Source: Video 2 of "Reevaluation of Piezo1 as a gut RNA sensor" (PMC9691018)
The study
The authors use calcium imaging and whole-cell electrical recording in cultured cell lines to test whether single-stranded RNA and gut-derived extracts affect Piezo1, a stretch-gated ion channel.

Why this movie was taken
It illustrates the mechanical stimulation assay. A HEK293 cell (human embryonic kidney line) is filmed in transmitted light, in a single grayscale panel with no fluorescent marker. The glass patch pipette, on the left, is sealed onto the cell membrane and records whole-cell current; the recorded current is not shown. The dark mechanical probe, on the right, is a heat-polished glass micropipette (tip 3–5 µm wide) on a piezoelectric translator, set at 45° to the cell surface. In the assay, it starts about 1 µm above the cell and delivers 200 ms steps from 1 to 10 µm, 2 s apart; this clip covers one 5 µm step. The caption does not state whether this cell was transfected with Piezo1 or what was in the bath. Scale bar 10 µm; frame interval not given, no clock.

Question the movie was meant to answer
How is the mechanical stimulus delivered to a cell during recording, and what do the probe, pipette and cell visibly do?

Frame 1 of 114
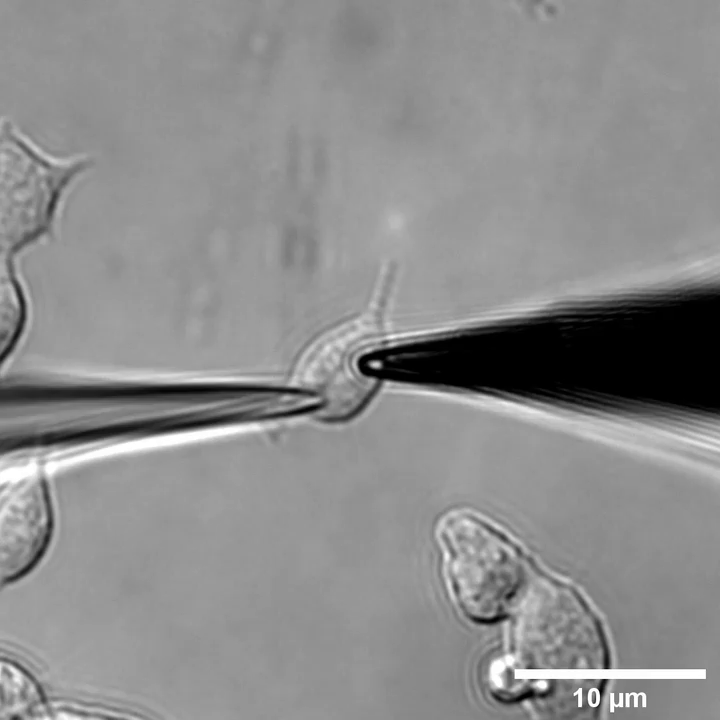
The system is a single HEK293 cell held between two glass tools, one that listens and one that pushes. The patch pipette is sealed to one flank; in whole-cell mode its interior is continuous with the cytoplasm, so it can clamp voltage and collect current from the entire plasma membrane. The probe will press on the other side of the cell. From other work, indentation strains the membrane and underlying actin cortex, and the added tension flattens and opens Piezo1, a trimeric, curved channel that admits cations, including Ca²⁺, and inactivates within tens of milliseconds. Whether this cell overexpresses Piezo1 is not stated, though HEK293 cells generally have some of their own. The 5 µm step therefore tests how force reaches the membrane; channel opening itself is invisible here.

The cell appears to be at rest before the step. It keeps a smooth, unbroken outline, granular cytoplasm and a thin process still extended from one end, with no blebbing or swelling to suggest damage. The pipette tip meets its edge, and the probe tip overlies the opposite side without obvious distortion of the cell, consistent with hovering about 1 µm above it, although this top-down view cannot exclude light contact. Neighbouring cells lie clear of the probe tip and can serve as unpressed references.

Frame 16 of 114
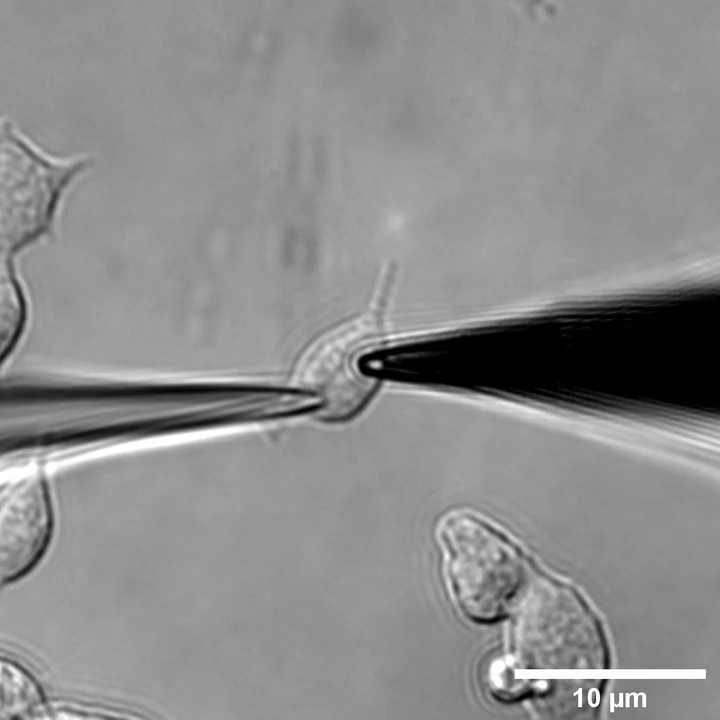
The cell is still at mechanical rest, and the step has not yet begun. Its outline, its thin process and the pipette's contact with its flank all hold steady, and the probe tip stays in place over the opposite side. The neighbouring cells are equally still.

This quiet baseline tells us that the attachment to the dish and the pipette contact are stable enough that later displacement of this cell, if it coincides with probe movement, can be credited to the push rather than to drift or crawling. It also argues against gross swelling or blebbing from the recording configuration over this stretch, though seal quality can only be judged from the current. If Piezo1 is present, most of its channels are probably closed, because resting membrane tension in other work opens few of them; nothing here reports on that directly.

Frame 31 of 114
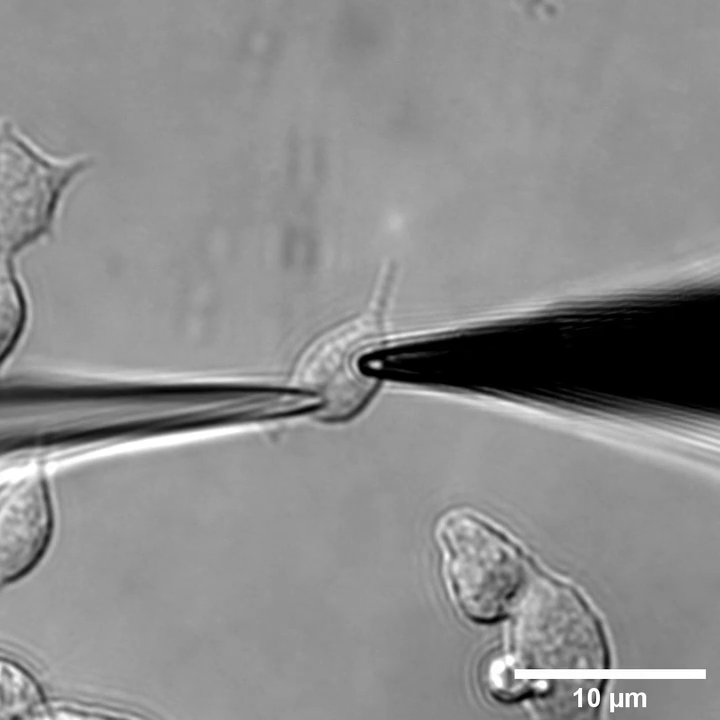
The cell remains unstimulated: its outline, granular cytoplasm and thin process hold their positions, the probe tip has not advanced, and the pipette still meets the same flank. The neighbouring cells are unchanged too.

The longer baseline shows that the cell's adhesions and cortex are holding its shape against whatever steady load the two tools impose, with no visible slow yielding, retraction or rounding. If the probe were already touching the cell lightly, that contact would be static. Piezo1 channels in other work inactivate under sustained force, so a constant light load would probably evoke little ongoing current compared with a fast step, although this movie cannot test that.

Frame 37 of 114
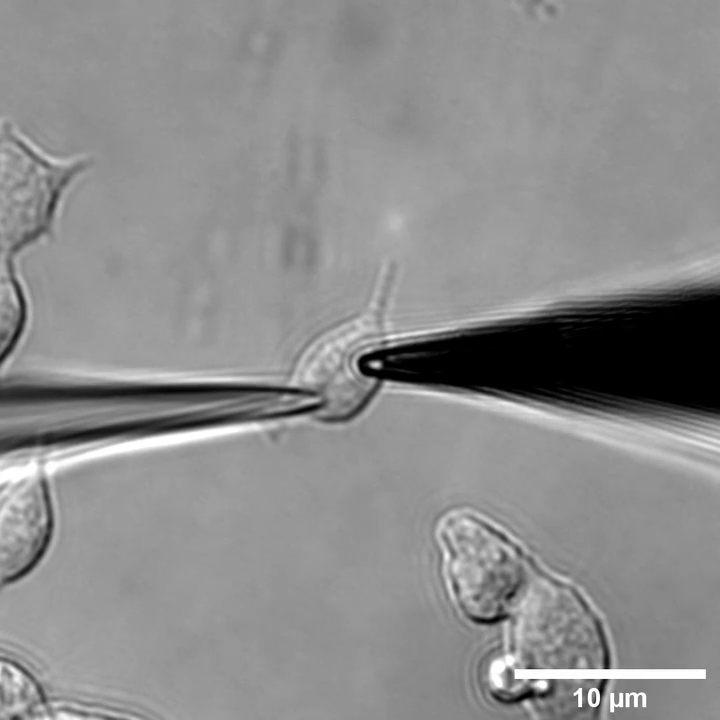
The cell is still waiting for its stimulus: its outline, granular cytoplasm and thin process are unchanged, the probe tip has not advanced over it, and the pipette keeps its place on the opposite flank. The neighbouring cells are equally still.

The unchanged shape means that no indentation large enough to see has yet loaded the membrane and cortex, so any mechanically evoked current should still lie ahead. It does not mean the cell is inactive: ion pumps, leak channels and cortical actin turnover probably continue, but none of these would visibly alter the cell's outline over so short a stretch.

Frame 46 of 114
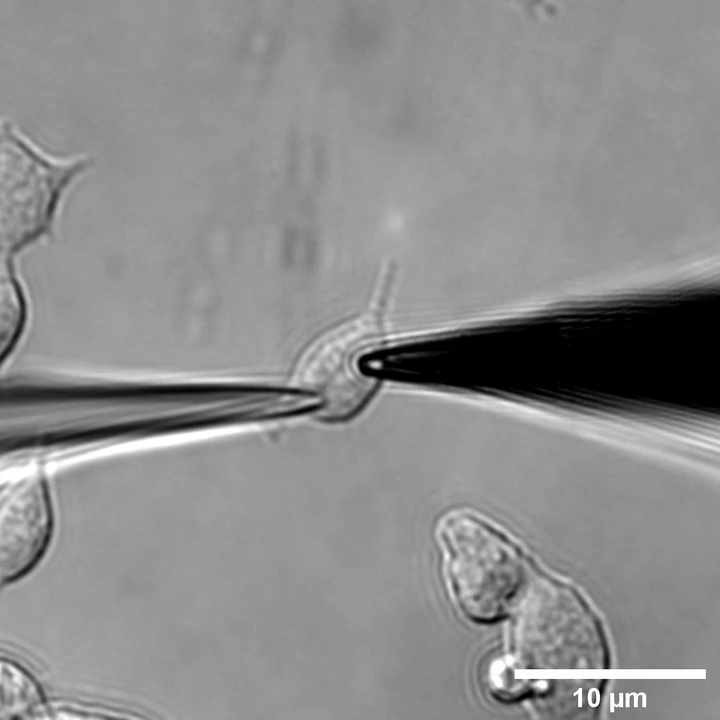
The cell stays at mechanical rest, with no stimulus delivered over this interval. The probe tip holds its place over the cell, and the cell's outline, thin process and contact with the patch pipette do not shift. The neighbouring cells are also still.

This continued stability tells us that the cell's adhesions and cortex are still in balance with whatever small forces the tools exert, with no sign of creep, retraction or blebbing before the step. In the whole-cell configuration, the pipette solution is probably still exchanging with the cytosol by diffusion. That exchange is invisible here, but the steady outline argues against any osmotic mismatch large enough to swell or shrink the cell, and swelling could itself alter membrane tension.

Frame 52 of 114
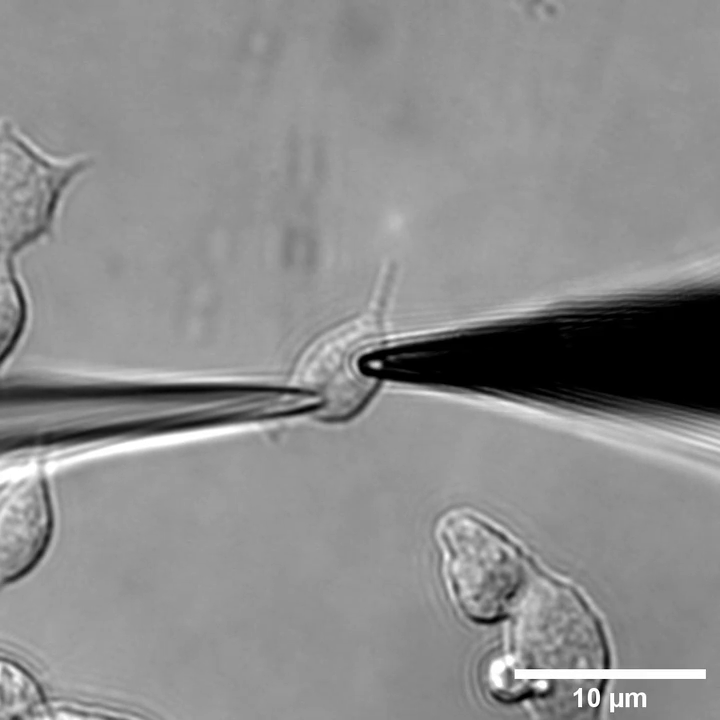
The cell is still at mechanical rest, with the step yet to come. Its outline, thin process and pipette contact have not moved, the probe tip holds its place over the opposite side, and the neighbouring cells are also unchanged. The membrane and cortex therefore still carry only their resting load, plus any static light contact from the probe.

The cell's size matters for how severe the coming step will be. By the scale bar, the cell body is only about 5–6 µm across and the probe tip under 2 µm wide. Both are smaller than expected, since HEK293 cells are typically 10 µm or more and the stated tip is 3–5 µm, so the bar may understate true sizes. Even in a larger cell, a 5 µm step along a 45° path would lower the tip by roughly 3.5 µm. With about 1 µm of clearance to close first, the indentation would probably be a few micrometres at most.

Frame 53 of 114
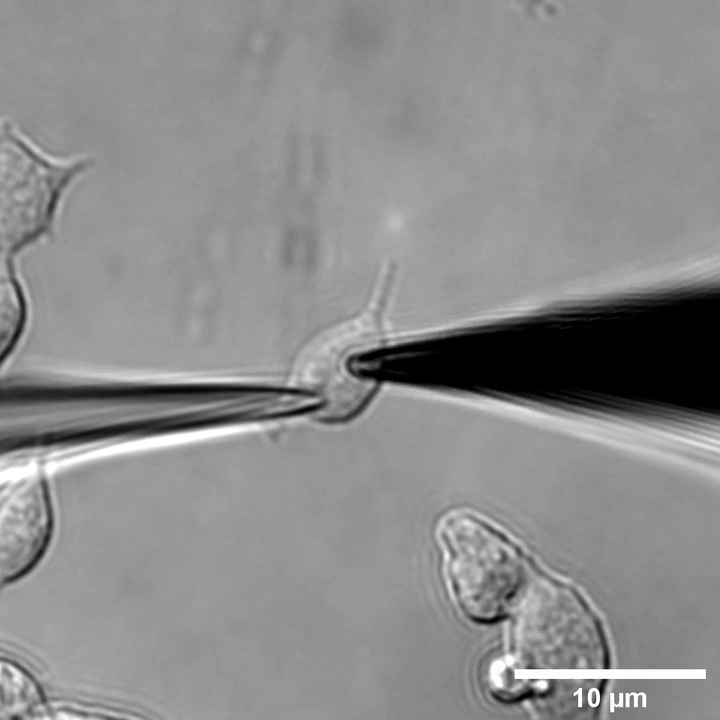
The mechanical step has begun, and the cell is being pushed. The probe tip jumps inward over the cell body, toward the pipette side, and shows faint traces of both its old and its new position, so the move took place within this one exposure. The granules around it smear, as expected if they move with it.

The cell gives way at once, and not only under the tip. Its far margin, between the process and the pipette, moves outward by about 0.15 µm by the bar, and the base of the process shifts with it, while the process farther out, the pipette and the neighbouring cells stay put. That local movement shows that the probe is loading the cell, almost certainly by contact, and that force reaches the far side through cytoplasm and cortex. In other work, Piezo1 current at a 45° probe angle peaks about 4 ms after it starts (PMC11734767), so any such current would probably begin within this exposure.

The leading rim of the tip has advanced only about 0.5 µm by the bar, against roughly 3.5 µm expected sideways for a full 5 µm step at 45°. The step may be incomplete, or the bar or assumed geometry may be off.

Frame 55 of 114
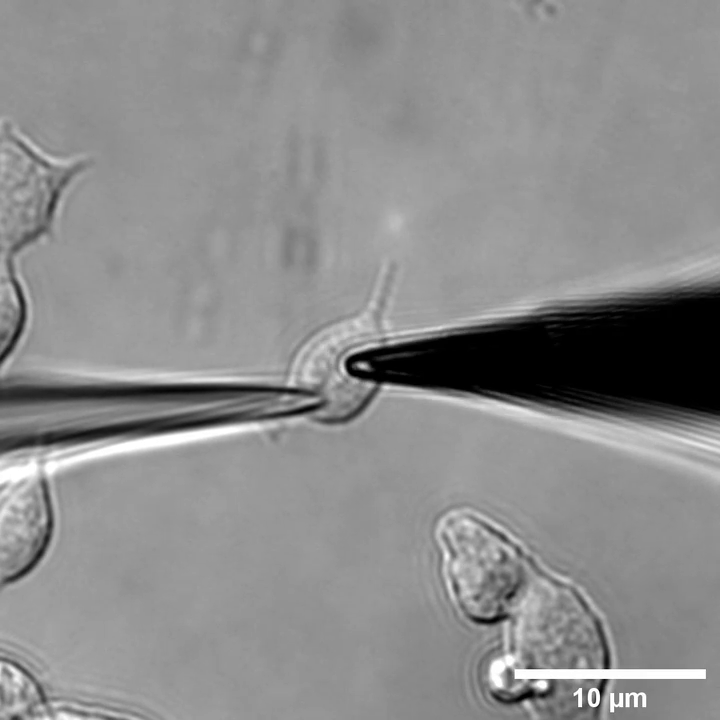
The cell is now held in deformation, and it bulges. The probe tip has settled with a sharp outline about 0.6 µm inward of its start by the bar, and the granules are clear again, so their earlier smearing was motion blur. This makes an unfinished sideways advance a less likely reason for the small travel.

The far margin now stands about 0.2 µm outward of its resting place, roughly a third of the tip's travel. The lower margin moves outward too, by about 0.06 µm, and even the margin beside the probe shifts slightly outward, against the direction of the push. The cell is therefore not simply sliding: it is probably being squeezed, with displaced cytoplasm pushing the cortex out on its free sides while adhesions hold the base. The process is tugged at its root but almost still farther out, as if anchored there, and the pipette does not move.

Membrane and actin cortex are probably stretched both under the tip and along the bulging margins. In other work, Piezo1 current decays within about 2–30 ms while the stimulus is still on (PMC11734767), so any response here could already be fading in a static-looking cell.

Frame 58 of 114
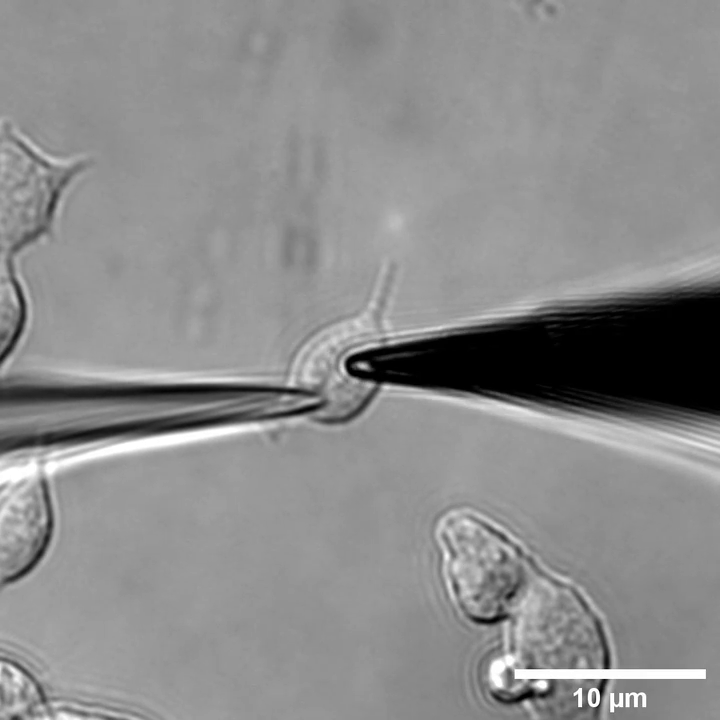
The cell is still held in deformation, and its bulge is steady. The probe tip keeps its advanced position, and the displaced far margin, lower margin and process base hold theirs to within about 0.01 µm, so the cell's shape reached a balance as fast as this movie can follow, with no further visible creep. Because the translator fixes the tip's position rather than its force, a constant shape does not show that the load inside the cell is constant. As cytoplasm flows and cortical crosslinks rearrange, stress is probably relaxing at an unchanged depth. The bulge is smooth and shared by the whole margin, with no local bleb, so the cortex appears to stay attached to the membrane.

In other work, how fast membrane tension spreads depends on the cell type: it equilibrates within seconds in a retinal bipolar terminal but does not propagate in chromaffin cells (PMC11580022). Any Piezo1 opening would probably be strongest near the tip, but the far margin is moved as well, so it need not be confined there. The whole-cell pipette would collect current from either place.

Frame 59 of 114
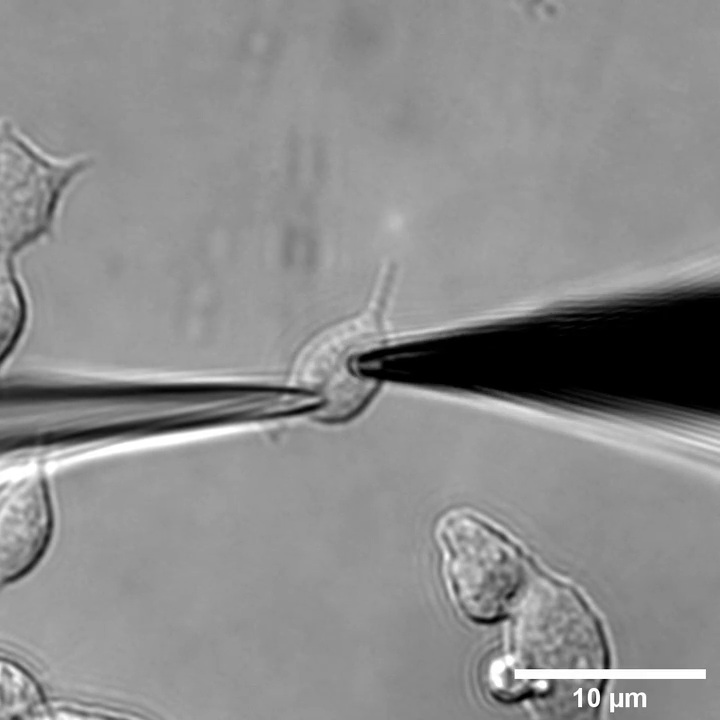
The cell is now being unloaded as the probe withdraws. The dark body of the tip pulls back by roughly the distance it had moved in, while a faint rim remains at the advanced position, so this exposure probably caught the tip in both places. The rim should not be read as a dent in the membrane.

The cell recoils as the probe leaves. Its bulging far margin draws back from about 0.2 µm to about 0.15 µm of outward displacement by the bar, and the lower margin and the base of the process start to return as well. Nothing shows the cell sticking to the glass and being dragged along, and the pipette does not move. Elastic recoil of membrane and cortex is probably lowering tension, with slower viscous recovery to follow. In other work, Piezo1 channels still open close when force is removed, while inactivated ones need longer to recover, so pauses between steps help.

If the step lasted 200 ms, its roughly six-frame hold implies about 30 ms per frame, too coarse to resolve channel gating.

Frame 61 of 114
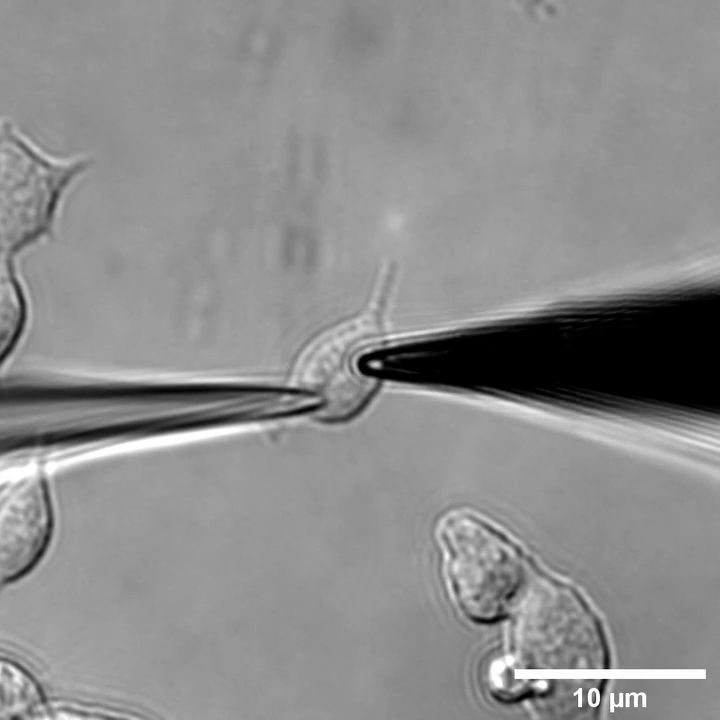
The cell is now released from the step but has recovered only part of its shape. The probe tip is back within about 0.02 µm of its starting place, with a crisp outline and no rim beyond it, yet the far margin still stands about 0.08 µm outward of rest by the bar, some 40% of its peak displacement. The lower margin and the base of the process also remain slightly displaced. Since the glass is already back, these leftovers belong to the cell and are not an optical effect of the probe, which also confirms that the push truly deformed it.

The pattern is that of a viscoelastic body: membrane and cortex probably gave the fast elastic recoil, and the remainder waits on slower flow of cytoplasm and rearrangement of cortical actin. No membrane strand is visibly pulled out by the glass, and the pipette contact holds. Blebs in other cells take seconds to grow, so their absence cannot yet exclude cortical damage. If Piezo1 was activated, its current has probably ended, while inactivated channels may still be recovering; only the current trace could show this.

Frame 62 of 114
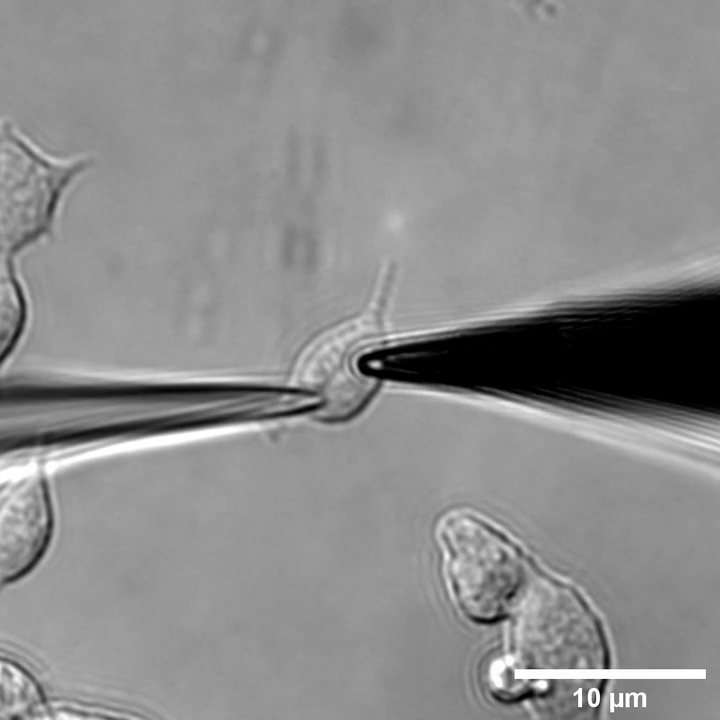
The cell goes on recovering, slowly. The probe tip keeps its withdrawn position, and the far and lower margins creep inward by about 0.01 µm by the bar, a change far smaller than the recoil seen as the probe left. The far margin is still about 0.07 µm outward of rest. The fast, elastic part of the recovery is therefore over, and the slow part has begun, probably as cytoplasm flows back and the cortex rearranges. The surface beneath the tip is hidden by the glass, so a dent there could be refilling unseen.

The pipette tip still meets the same flank, so the push and withdrawal did not visibly dislodge it. That is necessary for recording the next step from the same cell, but only the current could show that the seal stayed tight. One more frame, perhaps 30 ms if the hold lasted 200 ms, is too short to judge delayed blebbing or swelling.

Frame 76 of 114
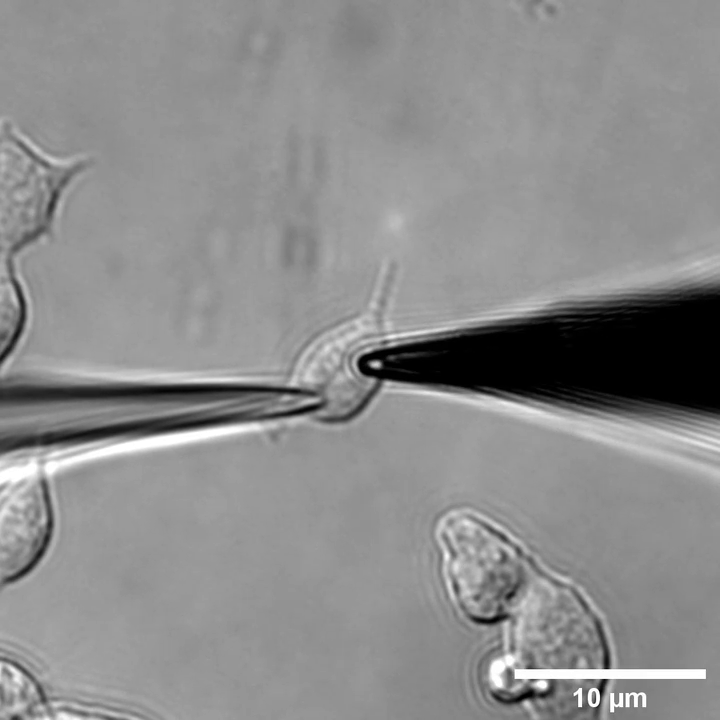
The cell has continued its slow recovery and shows no damaging delayed reaction. With the probe fixed in its withdrawn position, the far margin has crept inward from about 0.07 µm to about 0.04 µm of residual displacement by the bar, and the lower margin and the base of the process are almost back at rest. If the hold lasted 200 ms, this took about half a second, far longer than the initial recoil, and most of it came early. Such slowing is expected of passive viscous flow in the cytoplasm and cortex, though active cortical tension could help pull the bulge in.

No swelling or bleb appears, although a slowly growing bleb or a lasting dent under the glass is not ruled out. If Ca²⁺ entered through Piezo1, it could in principle stimulate actomyosin contraction, but no rounding or shortening beyond the resting outline appears. That says little about whether channels opened, since the influx would be brief, contraction usually takes seconds or longer, and whole-cell pipette solutions commonly contain Ca²⁺ chelators. Any inactivated channels are probably recovering during this pause, ahead of the next step in the full assay.

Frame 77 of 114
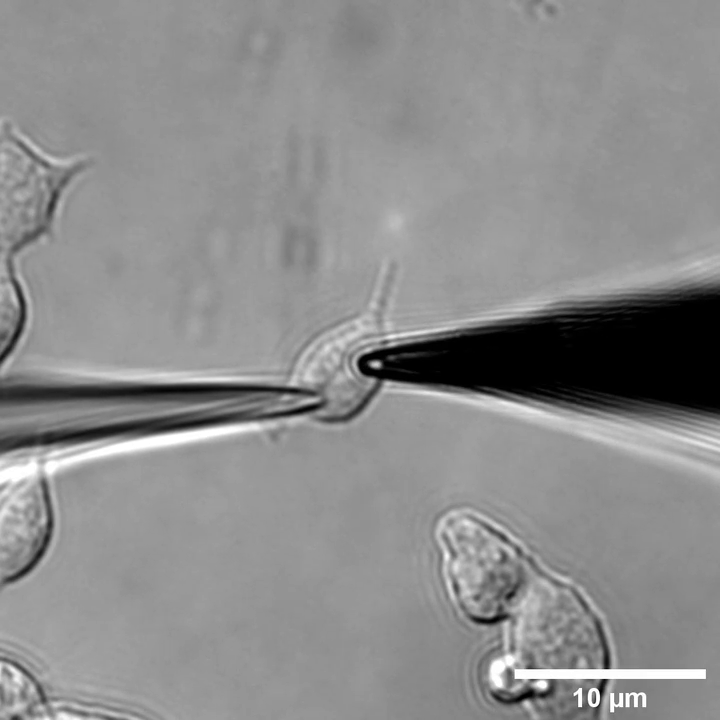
The cell did not visibly change over this single frame. Its far margin still sits about 0.04 µm outward of rest by the bar, while the pipette, the withdrawn probe and the neighbouring cells are all still.

One more frame, roughly 30 ms if the hold lasted 200 ms, adds little to the case against delayed swelling or blebbing. It does show that the cell is not visibly being pulled between its two glass contacts after release, so the membrane is probably close to its resting load, with only a small residual strain. In other work, Piezo1 recovers from inactivation over hundreds of milliseconds to seconds, so any channels that inactivated during the push may be only partly available again. That recovery changes nothing in the cell's shape and would show only in the response to a later step.

